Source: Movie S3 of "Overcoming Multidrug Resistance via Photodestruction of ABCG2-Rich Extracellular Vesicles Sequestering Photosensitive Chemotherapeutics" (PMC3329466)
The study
The authors work with MCF-7/MR, a mitoxantrone-resistant human breast cancer line. Neighbouring attached cells form extracellular vesicles (EVs) between them, whose membrane is rich in the drug efflux pump ABCG2. The authors load cells with fluorescent, light-sensitive anticancer drugs, ask where each drug goes, and test what illumination does to the loaded cells.

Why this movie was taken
It follows live MCF-7/MR cells incubated with 10 µM C-1266 for 5 h at 37°C. C-1266 is an imidazoacridinone that ABCG2 does not transport. Green is the fluorescence of the drug itself; there is no separate organelle or nuclear stain. The blue excitation light (about 470 nm) used for imaging is also the light treatment. Single panel, widefield, ×630. The label "EV" marks extracellular vesicles. The caption gives 1 min of illumination with one picture per second, but the file has only 26 frames, so the time per frame is uncertain. No clock is printed. Scale bar 10 µm.

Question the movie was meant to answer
Where is C-1266 in these cells, and does its distribution change during continuous illumination?

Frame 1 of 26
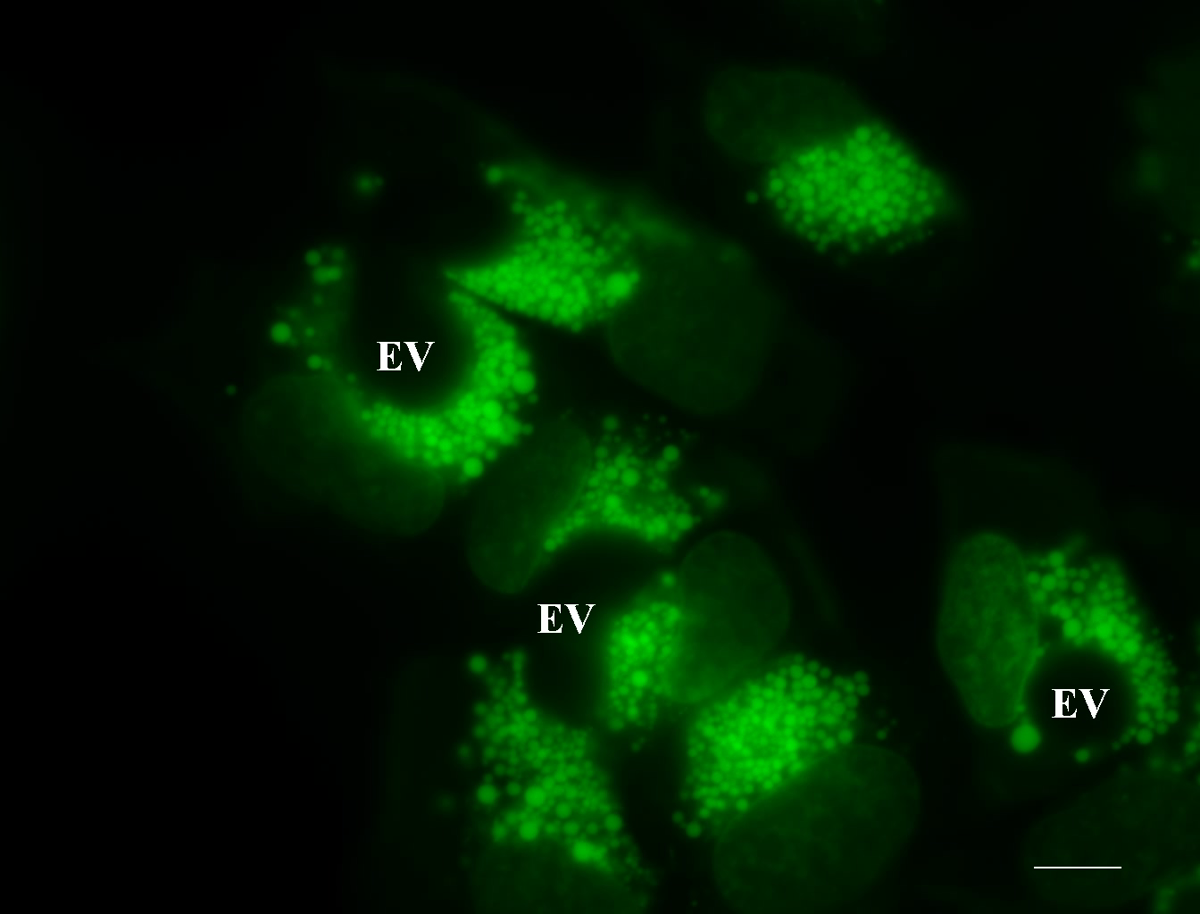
These drug-resistant breast cancer cells have packed C-1266 into crowded, round cytoplasmic vesicles beside their nuclei and left the extracellular vesicles they share almost empty. In this line, EVs are lumens sealed between neighbouring cells, and ABCG2 in their membrane pumps its substrates out of the cytoplasm into them. C-1266 escapes that pump, and the dark EV lumens bordered by loaded cytoplasm fit this.

The loaded compartments are probably lysosomes. Imidazoacridinones are weakly basic, so they cross membranes uncharged, become protonated in an acidic lumen and are trapped. Without an organelle marker, other acidic vesicles or lipid droplets cannot be excluded. Many are about 1–2 µm across, large for lysosomes, perhaps because trapped base draws in water, although out-of-focus widefield light enlarges them too.

Large, smooth oval nuclei show only a weak signal, suggesting a little drug there, perhaps bound to DNA, with some out-of-focus light added. The surrounding cytoplasm is darker still.

The sharp vesicle outlines show that the stores are holding drug at this point. The excitation light now tests them: if excited C-1266 generates reactive oxygen species that damage the vesicle membranes, drug should leak into cytoplasm and nuclei; if the membranes hold, the vesicles should only bleach.

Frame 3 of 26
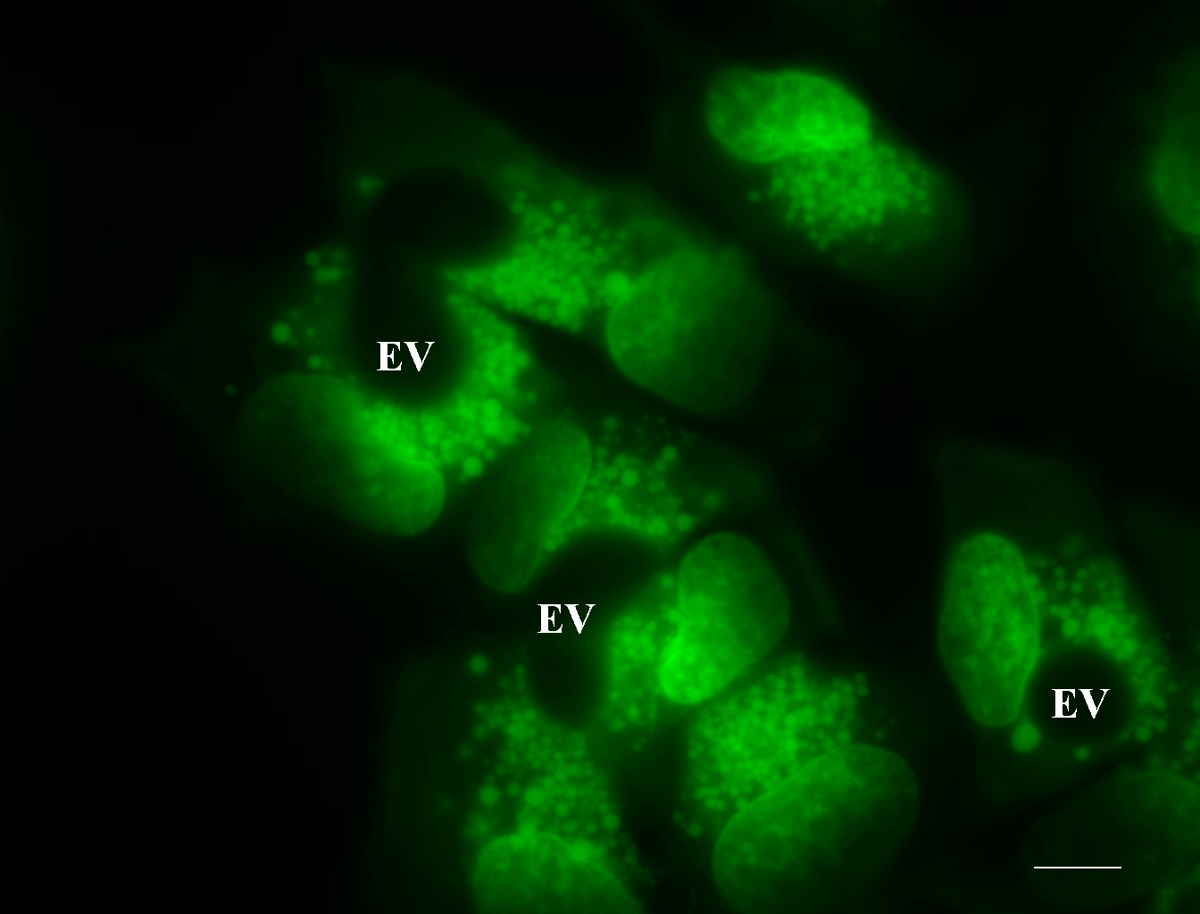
The vesicles are starting to give up C-1266 under the light, and the nuclei are taking it up. One frame in, the nuclei of the isolated cell, the cell at the right-hand EV and the cell right of the middle EV have already brightened on the side facing their vesicles, and cytoplasm away from the clusters has roughly doubled in signal in most cells. By frame 3 most other nuclei follow, with the same vesicle-side gradient, as expected if drug diffuses from a local store and is slowed by binding, probably to DNA; vesicle glare adds to the near side.

The clusters lose little total signal at first, because haze fills in between vesicles as individual ones fade. The fluorescence of the whole field rises by about a third, so released drug probably shines more per molecule, perhaps because crowding or acidity quenched it in the stores. Brightness therefore shows where drug goes but not how much moves; bleaching alone could not brighten nuclei.

Most vesicles remain as round bodies with about 70% of their starting contrast, so they have leaked rather than disintegrated, while a minority have already emptied. Photo-oxidative membrane damage is likely, but loss of the pH gradient alone could also free the drug. EV lumens stay dark, matching earlier work in which C-1266 did not accumulate in EVs (PMC3025911).

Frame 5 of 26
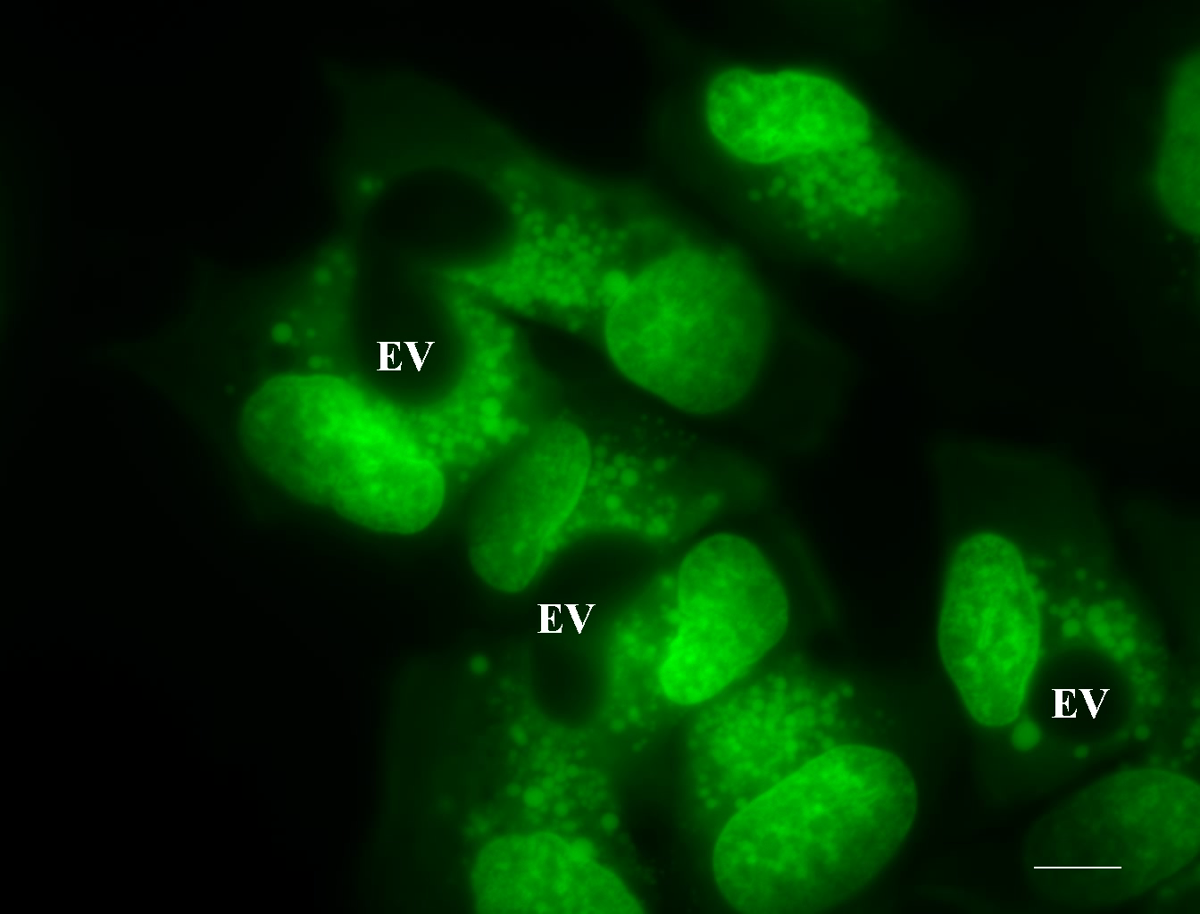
C-1266 is now spreading across the nuclei, which have become the brightest compartment in most cells. The far sides are catching up but have not equalised: beneath the uppermost labelled EV, the near side of the nucleus was almost four times brighter than its outer end and is now about twice as bright, and its round neighbour across the EV still shows a clear gradient. This fits drug entering from the vesicle side and advancing as it binds and unbinds. The mottled nuclear signal suggests uneven chromatin binding, probably to DNA, as shown for the related C1311 (PMC2362878), though no DNA stain confirms it here.

About half of the vesicles that can be followed have now lost most of their contrast, while others stay bright, so their membranes probably fail at different times. Uptake is uneven and is not explained by visible store size alone: the central cell, with sparse vesicles, and the cell with the round nucleus, with a dense cluster, have similarly dim nuclei.

Cytoplasmic haze is levelling off in most cells and still growing around the uppermost EV, so drug passes through the cytoplasm towards binding sites. Drug is thus loose beside the EVs, yet their lumens stay dark, which strengthens the case against export.

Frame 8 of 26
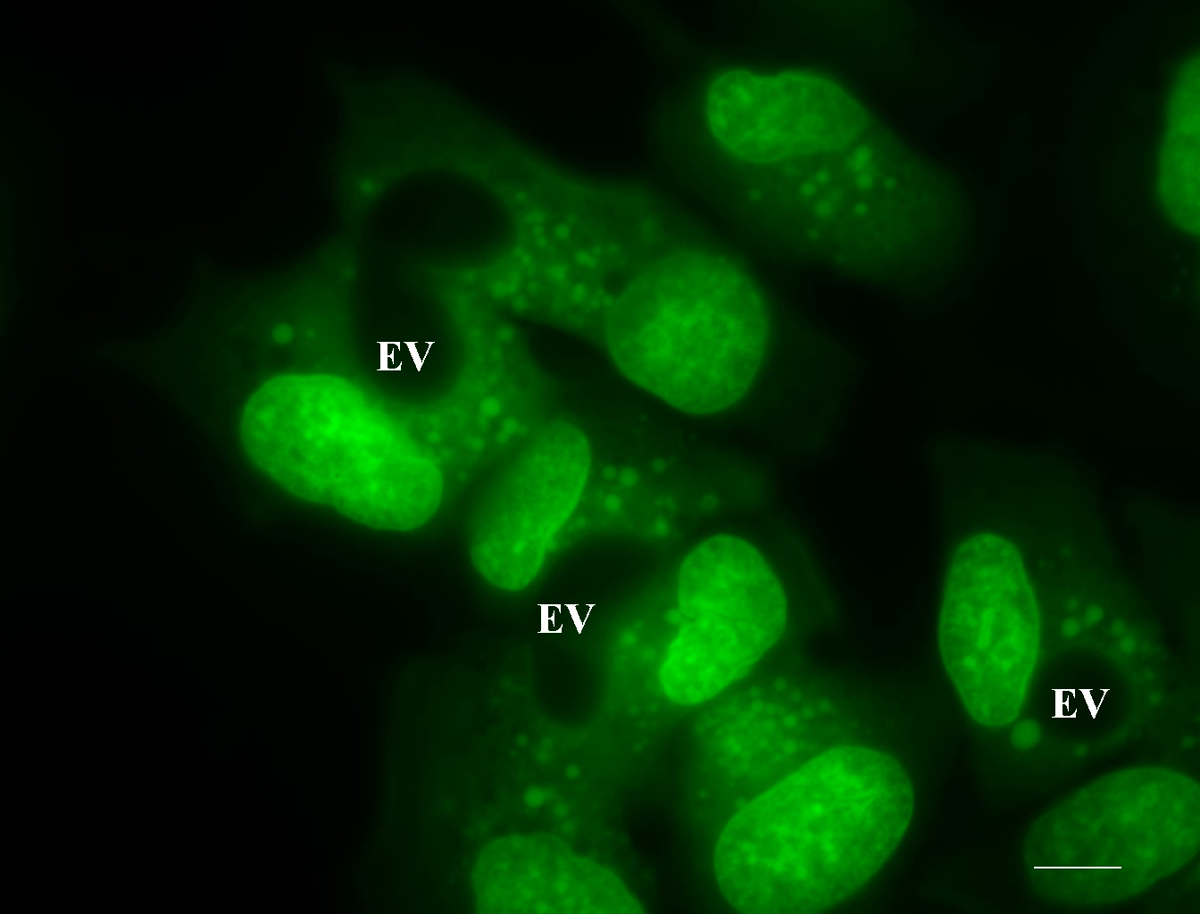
The vesicle population is emptying one vesicle at a time, often abruptly. Crowded clusters have thinned to scattered bodies, most clearly in the isolated cell. Vesicle size makes little difference to the timing, so the state of each membrane or its drug load probably matters more. One large vesicle against the round nucleus stays bright and then loses its drug within one frame, leaving a dark round spot. Such abrupt loss suggests sudden membrane failure rather than slow bleaching. The spot may be an emptied vesicle that still excludes cytoplasm.

The released C-1266 still reaches lagging nuclei: the central cell's nucleus and the one at the lower right edge brighten, and the vesicle-to-far-side gradients have largely gone. The isolated cell's nucleus, among the first to load, now loses about a third of its signal, on its far side as well as near the vesicles. Other nuclei under the same light hold or gain signal, so uniform bleaching is a poor explanation. Crowded drug on its DNA may be quenching itself, or drug may be leaving.

Cytoplasmic haze is steady in most cells and still rises around the uppermost EV, yet the EV lumens remain dark. Cell outlines hold, with no blebbing.

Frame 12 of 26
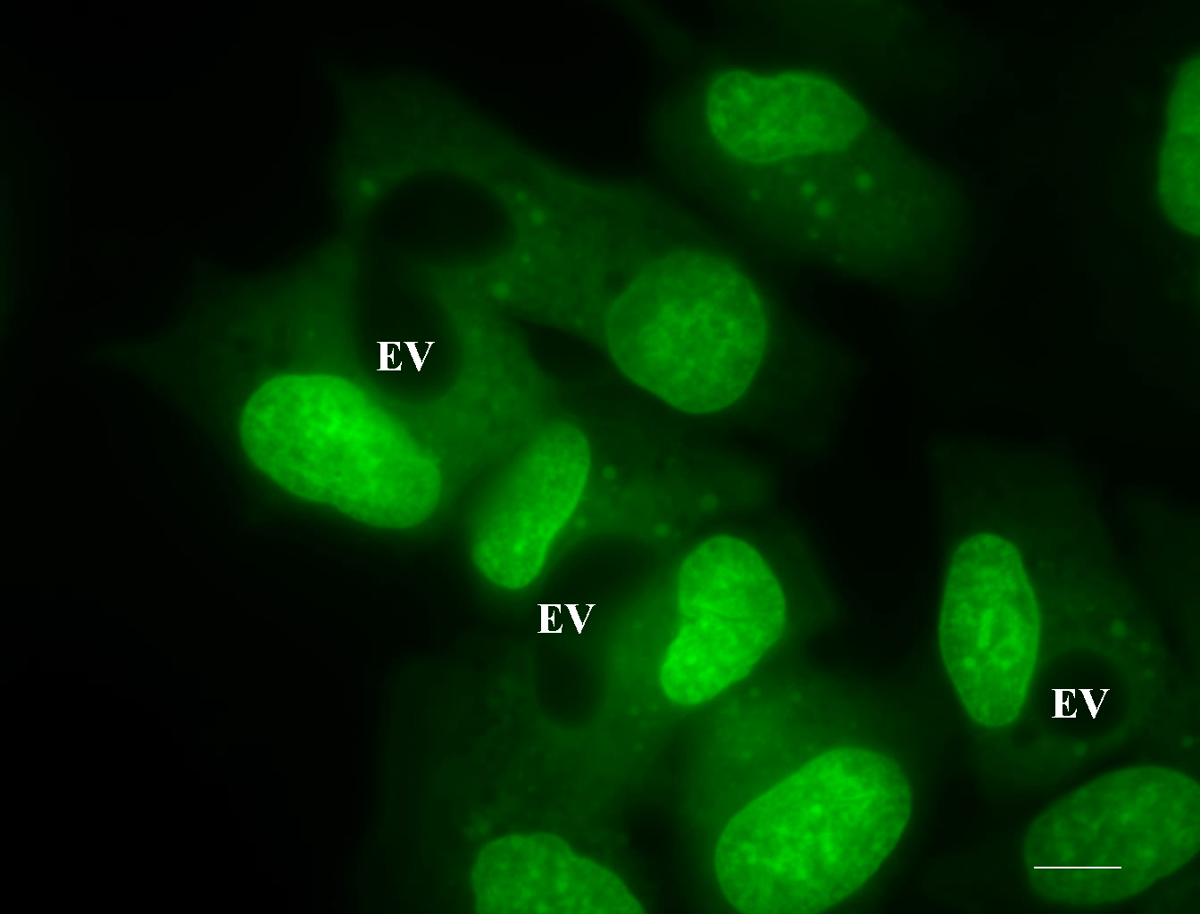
The vesicle stores are nearly spent, and C-1266 is now held mainly in the nuclei, with a smoother haze left in the cytoplasm. Individual vesicles keep losing drug abruptly and at different times. Large ones beside the uppermost EV vanish first, the big vesicle between nucleus and EV in the right-hand cell goes one step later, and the largest one left in the central cell goes a step after that.

The right-hand vesicle shows its release directly: as it collapses, the cytoplasm below it brightens for a single frame, and by the next frame a dark round spot lies where it was. This fits a burst through a failed membrane, probably photo-oxidised, with drug then dispersing into the cell. The dark spot resembles the one beside the round nucleus, which persists, so both are probably emptied bodies that still exclude cytoplasm. Some small vesicles outlast these large ones, again pointing to drug load or membrane condition.

Nuclear signal has largely levelled off, as expected when supply runs out while bound drug stays put. Nuclear folds and mottling look crisper, probably from drug settling on chromatin and less vesicle glare. EV lumens remain dark despite drug in the adjoining cytoplasm, and cell outlines hold.

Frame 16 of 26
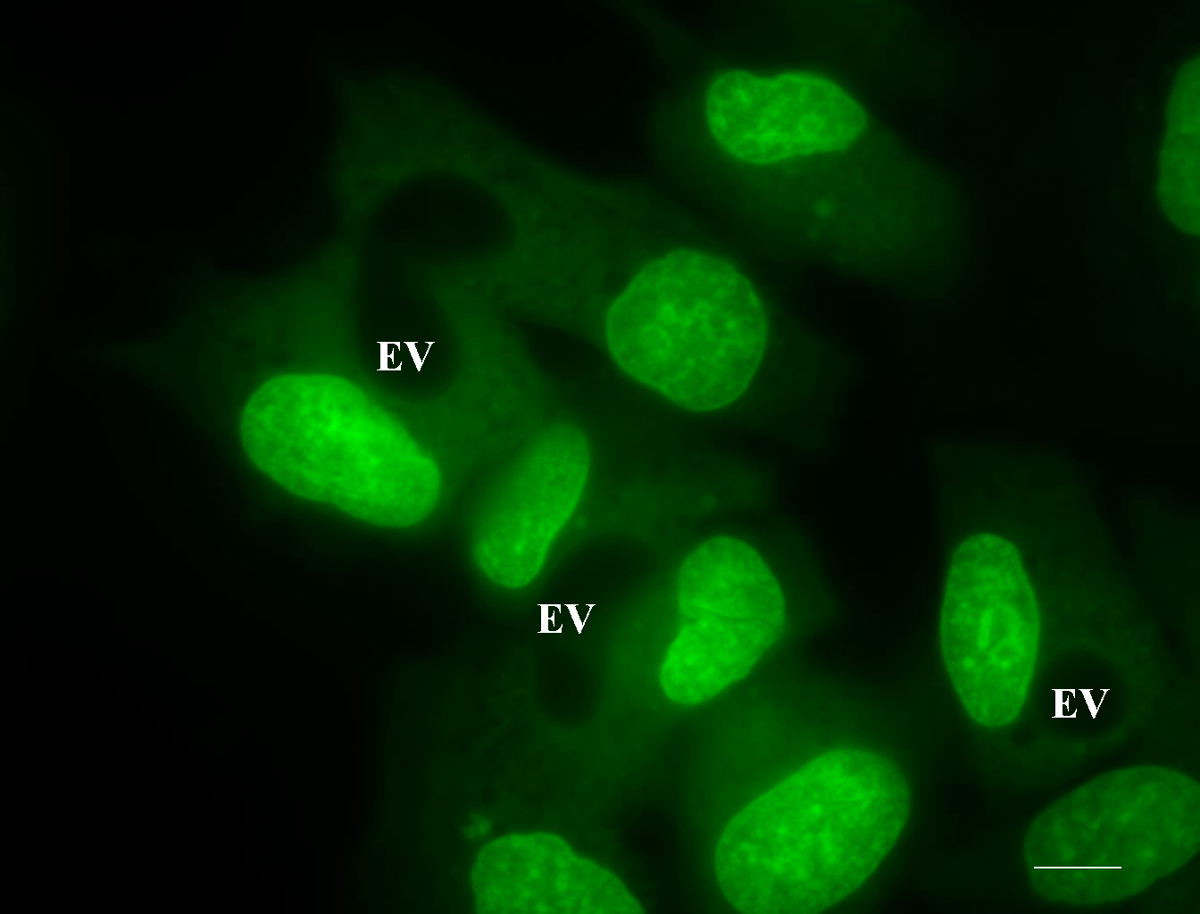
The cells have now lost almost all of their vesicular C-1266, and most of the drug still visible is in the nuclei. Most of the remaining vesicles disappear in the first two steps of this interval. In the isolated cell, two bright vesicles go in successive steps, while a third drops partway in one step and then holds, still clearly visible. A partial, stepwise loss suggests either two overlapping vesicles or a membrane that failed only briefly.

The isolated cell's nucleus, which had dimmed earlier, now brightens again by about a quarter, and the round nucleus by about a tenth, although few vesicles are left to feed them. Bleached drug cannot recover, so part of the earlier dimming was probably reversible, perhaps self-quenching of crowded drug that eases as drug spreads or bleaches. A small focus shift could contribute. Most other nuclei roughly hold their signal. Drug at the nuclear rim and in ring-like internal patterns suggests binding to peripheral chromatin and chromatin around nucleoli.

An irregular clump beside the nucleus in the lower-edge cell also brightens while round vesicles vanish, so it behaves more like something taking up or unmasking drug than a store that resists leaking. EV lumens stay dark, and cell outlines remain intact.

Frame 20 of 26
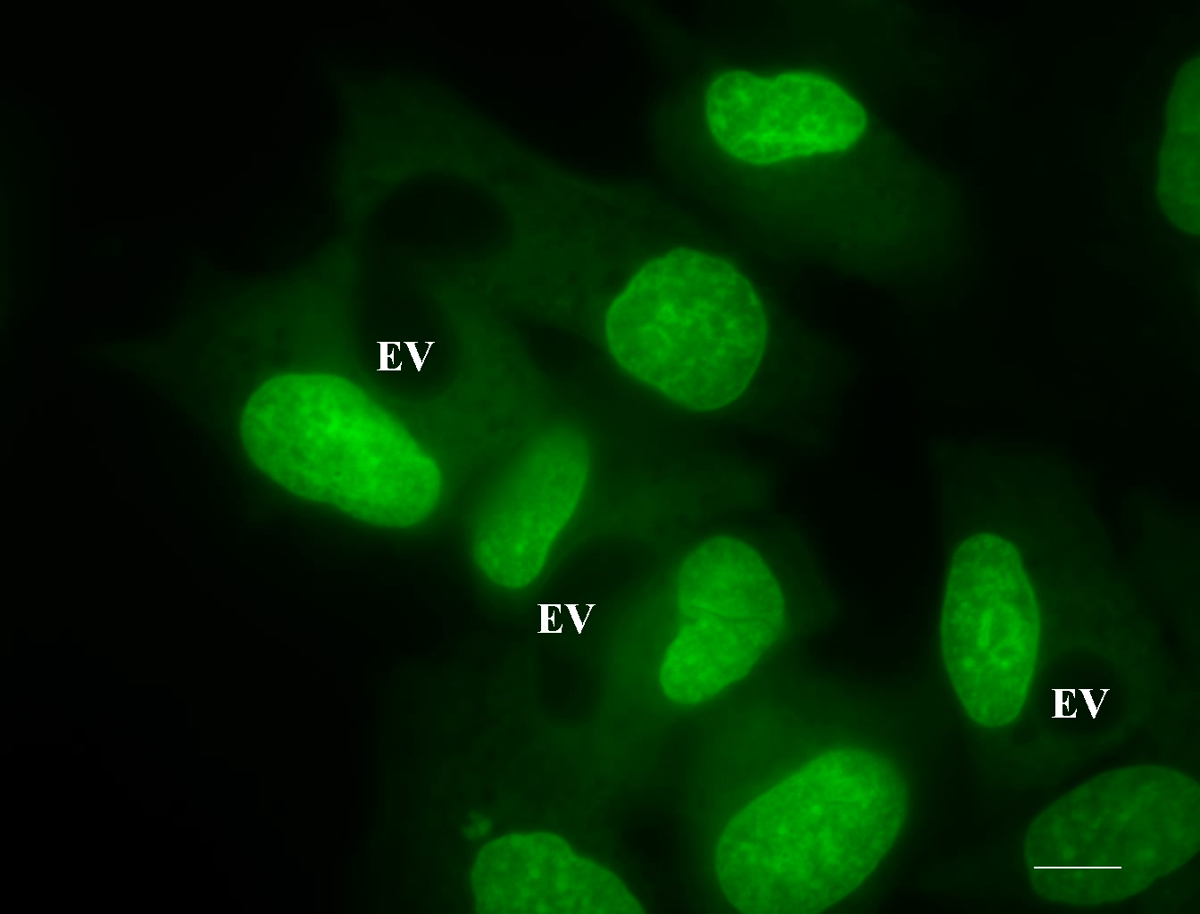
The redistribution is essentially over: the cells have no obvious round store left, and their C-1266 stays mainly in the nuclei. The isolated cell's last bright vesicle, after its earlier partial loss, vanishes in a single step at the start of this interval, and the faint vesicles near the middle EV fade into the cytoplasm. Most nuclei gain nothing from these losses, so these vesicles probably held too little drug to matter.

Most nuclei now dim by roughly 10%, as does the cytoplasm. With almost no supply left to mask it, bleaching under continued light is the simplest explanation, although loss of drug from the cells cannot be excluded. The isolated cell's nucleus is the exception: it brightens a little further and then levels off, and the round nucleus barely changes. Cells sharing the same light therefore differ, as they would if bleaching in some nuclei is offset by relief from self-quenching; that remains a guess. Nuclear patterns barely change, consistent with drug staying bound to chromatin.

The irregular clump in the lower-edge cell now dims in step with the nearby nucleus. Having brightened before, it is more likely drug-laden material than autofluorescent lipofuscin. EV lumens stay dark, and the cells keep their shape.

